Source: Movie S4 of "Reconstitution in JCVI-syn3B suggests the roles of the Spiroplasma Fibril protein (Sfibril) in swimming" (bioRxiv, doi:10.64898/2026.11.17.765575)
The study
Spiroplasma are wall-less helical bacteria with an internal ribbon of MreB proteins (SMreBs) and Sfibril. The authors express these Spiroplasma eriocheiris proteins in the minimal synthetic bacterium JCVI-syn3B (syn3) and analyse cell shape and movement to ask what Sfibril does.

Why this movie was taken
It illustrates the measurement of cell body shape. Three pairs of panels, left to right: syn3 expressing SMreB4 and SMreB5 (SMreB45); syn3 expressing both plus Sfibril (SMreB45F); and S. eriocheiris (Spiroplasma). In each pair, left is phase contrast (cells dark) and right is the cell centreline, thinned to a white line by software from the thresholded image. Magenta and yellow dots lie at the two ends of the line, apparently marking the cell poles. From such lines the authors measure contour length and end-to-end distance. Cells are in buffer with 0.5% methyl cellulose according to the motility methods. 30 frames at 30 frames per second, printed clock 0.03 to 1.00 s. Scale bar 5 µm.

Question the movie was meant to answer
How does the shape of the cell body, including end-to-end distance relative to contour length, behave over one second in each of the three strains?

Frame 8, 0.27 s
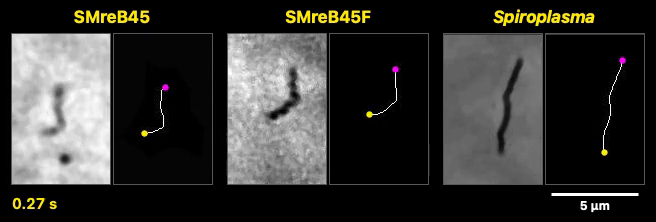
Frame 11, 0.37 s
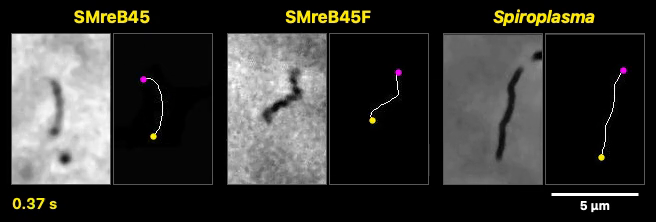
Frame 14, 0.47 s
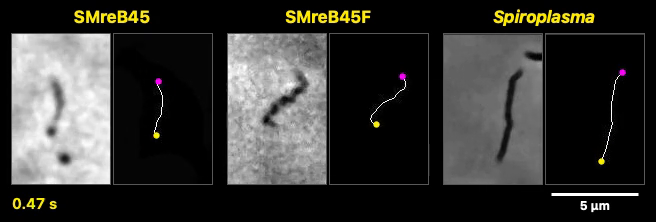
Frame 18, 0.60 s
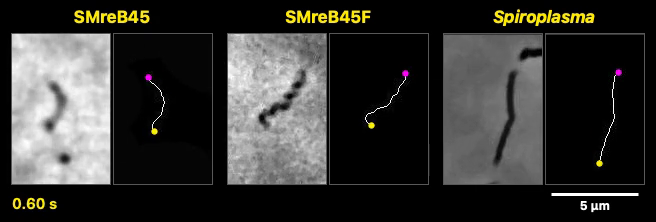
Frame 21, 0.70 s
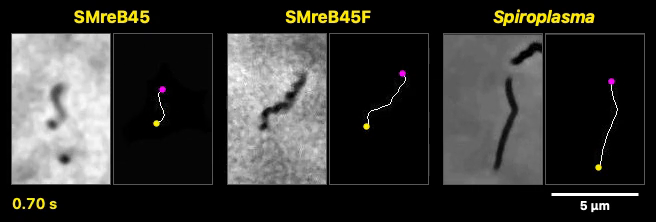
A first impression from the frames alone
A single bend slips through the medium and turns the cell, while a pair of opposite bends stays put and the body slides. Seen: from 0.20 to 0.47 s one elbow moves upward through the medium by over 1 µm while the poles move little, and most of the body ends up along the lower arm's direction. From 0.83 to 0.90 s two opposite bends stay nearly fixed in the medium while both poles shift toward the lower pole. Known: paired kinks in Spiroplasma restore body direction. Inference: single kinks may mainly reorient a reconstituted cell and pairs may translate it, so two gaits could arise from a few ribbon proteins.

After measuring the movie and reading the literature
Travelling bends drive one reconstituted swimmer
In one minimal cell carrying Spiroplasma proteins, bends travel along the body whether alone or in opposite pairs and the body slides the other way in both cases; a check in four more such cells found no pooled difference by bend number, so two separate ways of moving are not supported.

First, what could not be settled: bend handedness and liquid flow were not measurable, and the test in other cells, though now run, is a weak null.

Spiroplasma swim without flagella: a kink, the boundary between left- and right-handed stretches of the helical body, runs along the cell, and the body screws forward. The first reader saw, in one reconstituted cell, a lone bend sweeping through the medium and turning the cell, then two opposite bends staying put while the body slid, and proposed two gaits.

Both events are real, once each. The elbow moves 1.2 µm through the medium in frames 6-14. In frames 25-27 both opposite bends stay within 0.16 µm while the poles shift 0.3-0.6 µm. The background moves at most 2 px.

In the cell's own coordinates the contrast shrinks. All three tracked bends travel from the lower toward the upper pole, at 3-6 µm/s, and the body slides the other way in both phases. The turn is in the area axis, as material passes from one arm to the other; the line joining the poles hardly rotates. The pair slips by 0.6-0.7 µm at other times. In hand-picked windows the pair phase is about twice as fast. Counting bends automatically in the same cell gives 0.26 against 0.28 µm of slide at one threshold and 0.25 against 0.37 µm at another, so even this depends on the method.

In Movie S3, four SMreB45F cells gave 85 single-bend and 30 opposite-pair windows with no pooled difference in sliding or turning; nearly fixed moving bends were 2 of 30 and 3 of 29. One cell leans towards the claim: pairs slide 0.44 against 0.14 µm, and all three fixed pair bends are in it. Only three pair windows survive a stricter threshold. The strain without Sfibril could not serve as a control.

A planar drag model gives at most a third of the measured translation, so screw rotation is the likely propulsion; this is inferred, not seen.

The paper plots kink travel along the straightened body (Fig. 5B, C) and uses this movie only for end-to-end distance over length. The nearest paper opened, PMC6244147, reports that one kink turns the cell, the next restores it, and speed peaks during each turn, so one kink does both. What is new is only lab-frame bend positions in one reconstituted cell, consistent with known kink swimming.

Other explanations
1. Two gaits set by bend number (about 7%). For: the a check contrast and S3 cell F4. Against: pooled S3, 1 against opposite pair: slide 0.091 and 0.077 µm (p 0.66), pole-axis change 2.8 and 2.4 degrees (p 0.53); nearly fixed moving bends 2 of 30 (single) and 3 of 29 (pair, all in one cell). Windows from a cell are not independent.
2. Stage or crop drift (<2%). Against: 0-2 px.
3. Liquid flow (about 3%), untested directly. Against: flow would carry the bends too, but they stay while the poles move.
4. Centreline artefact (about 3%). For: line length varies 3.5-4.3 µm. Against: an independent ridge reproduces the main tracks.
5. Passive Brownian flexing as a minor part. Against: one-way travel of 3 of 3 bends.

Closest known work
Nearest: PMC6244147 (opened), spiroplasmas in methyl cellulose: the first kink changes orientation, the second restores it, and the cell advances along its axis. The orientation (major axis of the intensity distribution) jumps about 45 degrees per kink, and velocity is highest during that jump, so one kink both turns and propels. Same: axis change, pairing, motion opposite to the kink. Left as new: lab-frame bend positions in one reconstituted SMreB45F cell; no new principle.
PMC9710875 (passages): syn3 with two SMreBs, helix movement 8.2 µm/s, poor long-range travel. PMC8432965 (passages): review of kink travel and screw propulsion. PMC9663586 (passages): M. capricolum propagates kinks without directional swimming. PMC13310577 and PMC13310574, passages: kink travel in syn3; review. Shaevitz 2005 and Wolgemuth and Charon 2005, cited there, were not opened.

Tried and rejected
Two gaits: not supported by S3, nor by sliding in both phases. Drift: rejected. Planar bending as sole propulsion: rejected for translation; the model follows frame-to-frame rotation (r 0.80-0.85) but overpredicts net rotation in frames 5-15 (16-22 degrees against -1 to 1). Line tracking of the first elbow after frame 9: discarded, it jumped bends. Failed scripts: a check (rerun as 31) and a check (rerun as 40). SMreB45 control: cell N2 trace followed debris; N4 gave 12 single and 2 pair windows, and the S4 SMreB45 line was too unstable (1 window), so the control strain is untestable. The S4 Spiroplasma panel has no opposite-pair window. Test limits: at 28 degrees helix waviness may count as bends; at 38 degrees S3 displacement leans toward more with one bend (0.158, n=79, against 0.073 µm, n=3; p 0.07).

